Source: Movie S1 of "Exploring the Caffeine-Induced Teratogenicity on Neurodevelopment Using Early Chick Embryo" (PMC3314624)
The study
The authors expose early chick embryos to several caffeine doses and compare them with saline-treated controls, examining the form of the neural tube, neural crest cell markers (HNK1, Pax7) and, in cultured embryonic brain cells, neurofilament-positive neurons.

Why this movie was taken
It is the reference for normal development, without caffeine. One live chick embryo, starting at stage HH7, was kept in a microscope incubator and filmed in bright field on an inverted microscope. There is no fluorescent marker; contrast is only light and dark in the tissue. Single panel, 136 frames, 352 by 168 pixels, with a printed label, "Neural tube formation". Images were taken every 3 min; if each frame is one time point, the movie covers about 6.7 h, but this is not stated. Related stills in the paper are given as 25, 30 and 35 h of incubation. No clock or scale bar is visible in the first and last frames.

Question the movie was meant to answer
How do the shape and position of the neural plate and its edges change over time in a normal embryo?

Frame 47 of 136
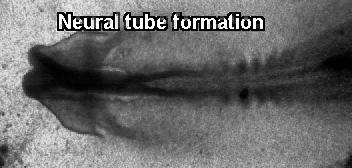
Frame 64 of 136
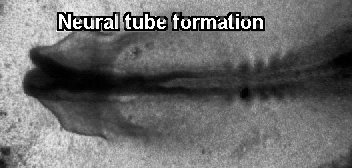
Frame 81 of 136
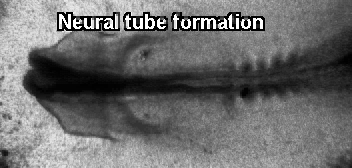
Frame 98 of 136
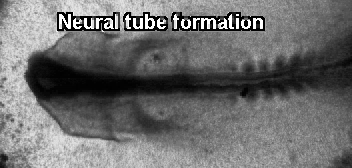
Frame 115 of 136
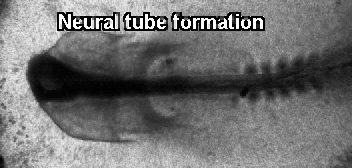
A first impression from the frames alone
The two sides of the foregut and heart-forming region slide tailward as a sheet and converge on the midline. Seen: the spots keep a roughly constant distance from the crescents as both move tailward, come closer together from about frame 81, and the arcs tighten around them, while the somites stay nearly fixed. Established: the chick intestinal portal moves tailward as it forms foregut (PMC5007377), and blocking contraction can leave heart primordia unfused (PMC4129494). Inference: contracting endoderm may draw both sides together while the neural folds above are closing. The background concerns only neural development, so this is an unmentioned readout in the same movie.

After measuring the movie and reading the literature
Foregut rim and nearby marks shift tailward together
While the neural tube closes in this one normal chick embryo, the rim of the forming gut pocket and two small marks beside it move tailward and toward the midline past nearly still somites, which fits the long-known way the chick foregut and heart tube form.

Three tests that the full interpretation needs could not be run: labelled endoderm and heart mesoderm, blocked contraction, and a second or treated embryo. The claim is therefore about visible motion in one embryo.

In the early chick a pocket of endoderm deepens tailward beneath the head. Its open edge, the anterior intestinal portal, becomes the foregut entrance, and the paired heart-forming regions meet beside it. The movie was made to show the neural tube closing, but the portal rim is visible as an arc on each side of the cord.

The first reader's description holds. In 1 of 1 embryo, 2 of 2 spots and all 4 rim bands move tailward at 0.64-0.76 px per frame, while the somites creep at about 0.1. Spot separation falls from 65 px at frame 65 to 39 px at frame 136, faster after frame 81 but not starting there. The arcs narrow from about 75 to 52 px after frame 85. The settling shift of frames 1-13 comes earlier. The gap between spots and rim is only roughly constant: in frames 65-80 the upper spot moves 0.48 and the lower 0.98, and the gaps change in opposite directions.

The interpretation must be narrowed. Spots alone could be particles, and the upper one starts as a cluster of refractile specks. Texture headward of the spots also moves at 0.6-0.8 px per frame in 4 of 4 side-halves in the spot row, but in only 2 of 4 nearer the cord. On the lower side the curved rim lies close to the spot, so the two are poorly separated. Beyond the spots, texture is nearly still by 16 px in 4 of 4. A synthetic moving layer was recovered well on the lower side and weakly on the upper, so moving endoderm farther back could be hidden. Tissue close to the rim moves; a long sliding sheet is not shown.

The best explanation is ordinary portal descent and convergence (about 0.85). Germ layer, contraction and any link to neural closure are untested.

The source text and movie legend discuss neural closure only. Fig. 1B-D shows the same embryo without comment on the arcs; the other figures and S1-S2 show other experiments. The stills imply about 10 h where 3-min frames give 6.75 h, so speed is about 65-100 um/h.

The process is known: the nearest opened paper, PMC7151090, describes collective transport of heart progenitors to the descending portal; PMC5007377 describes the portal's tailward movement; PMC4129494 cites failed fusion after blocked contraction. The likely closest primary paper, PMC3317971, could not be opened. Only this embryo's numbers are new.

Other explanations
1. Loose debris or yolk particles, unrelated to tissue. For: the upper spot begins as refractile specks, then darkens; a curved dark streak drifts independently in frames about 62-110; the spots' gaps to the rim change differently on the two sides. Against: 2 of 2 spots keep near rim speed and converge; texture near them moves too. Particles stuck to the surface would still report its motion. Freely drifting debris about 0.06; spot identity unknown.
2. A fold edge moving as an optical wave over stationary endoderm. For: texture ahead is nearly still, and near the cord 2 of 4 side-halves show no motion between rim and spot. Against: in the spot row 4 of 4 move with the edge. On the lower side the curved rim lies close to the spot row, so rim and texture are not cleanly separated there, and static scores reach 0.43-0.55 late even though the fast ones are higher (0.61-0.87). About 0.07.
3. Whole-embryo or stage drift: shift of 3-7 px in frames 1-13, before the claimed interval; afterwards somites and far texture are nearly still. About 0.01.
4. Splice, repeat or brightness artefact: frame differences steady near 6 after an early transient; mean brightness rises modestly, 102 to 118. Below 0.01.
5. Driver: endodermal contraction, growth, head extension or mesoderm motion. Cannot be separated here.

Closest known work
Nearest opened: PMC7151090 (passages), review of avian heart development. Same: by HH7-HH8 heart progenitors and adjacent matrix are collectively transported and converge at the midline, merging at the descending AIP; inhibiting myosin-based endodermal contraction before HH10 impedes fusion. Differs: no measurement of this embryo. What is left as new: only the numbers from this one control movie.
PMC5007377 (opened, passages): same: AIP endoderm moves caudally to form foregut, associated with the heart tube. Differs: subject is induction. It cites Bellairs 1953 and Stalsberg and DeHaan 1968 (Endodermal movements during foregut formation); not opened.
PMC4129494 (opened, passages): looping model; says blocking contraction before HH10 prevents vein fusion and can give cardia bifida, citing Remond 2006 and Varner and Taber 2012. Differs: later stage modelled.
PMC3317971 (Varner and Taber 2012): tried, not in the open collection; probably the closest primary paper, judged from title and citations only.
PMC10690059 (opened, passages): contraction-driven endoderm movement in hindgut, not foregut.
Cui 2009, Aleksandrova 2012/2015 and Hosseini 2017 are known here only from the PMC7151090 references.

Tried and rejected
Lower-spot track before frame 61: jumped to the rim. Before/after texture-persistence test: its control patches away from the rim also failed, so it says nothing. Flow with dt=24 and limited search: hit the search limit near the rim. Arc width 8 px behind the edge was noisy, and the 14 px values at frames 35 and 50 mis-picked the wall; only 14 px values from frame 65 are used. Synthetic moving-layer control: lower side fast score rose 0.21 to 0.41 at +22 px and 0.06 to 0.33 at +30 px, upper only 0.21 to 0.28 at +22 px, so absence of a fast layer ahead is not established on the upper side. The lower spot's own match is weak (r 0.36 pooled). The curved dark streak of frames about 62-110 moves independently and was not taken as tissue. Searches found no open primary paper measuring AIP tissue motion in chick.

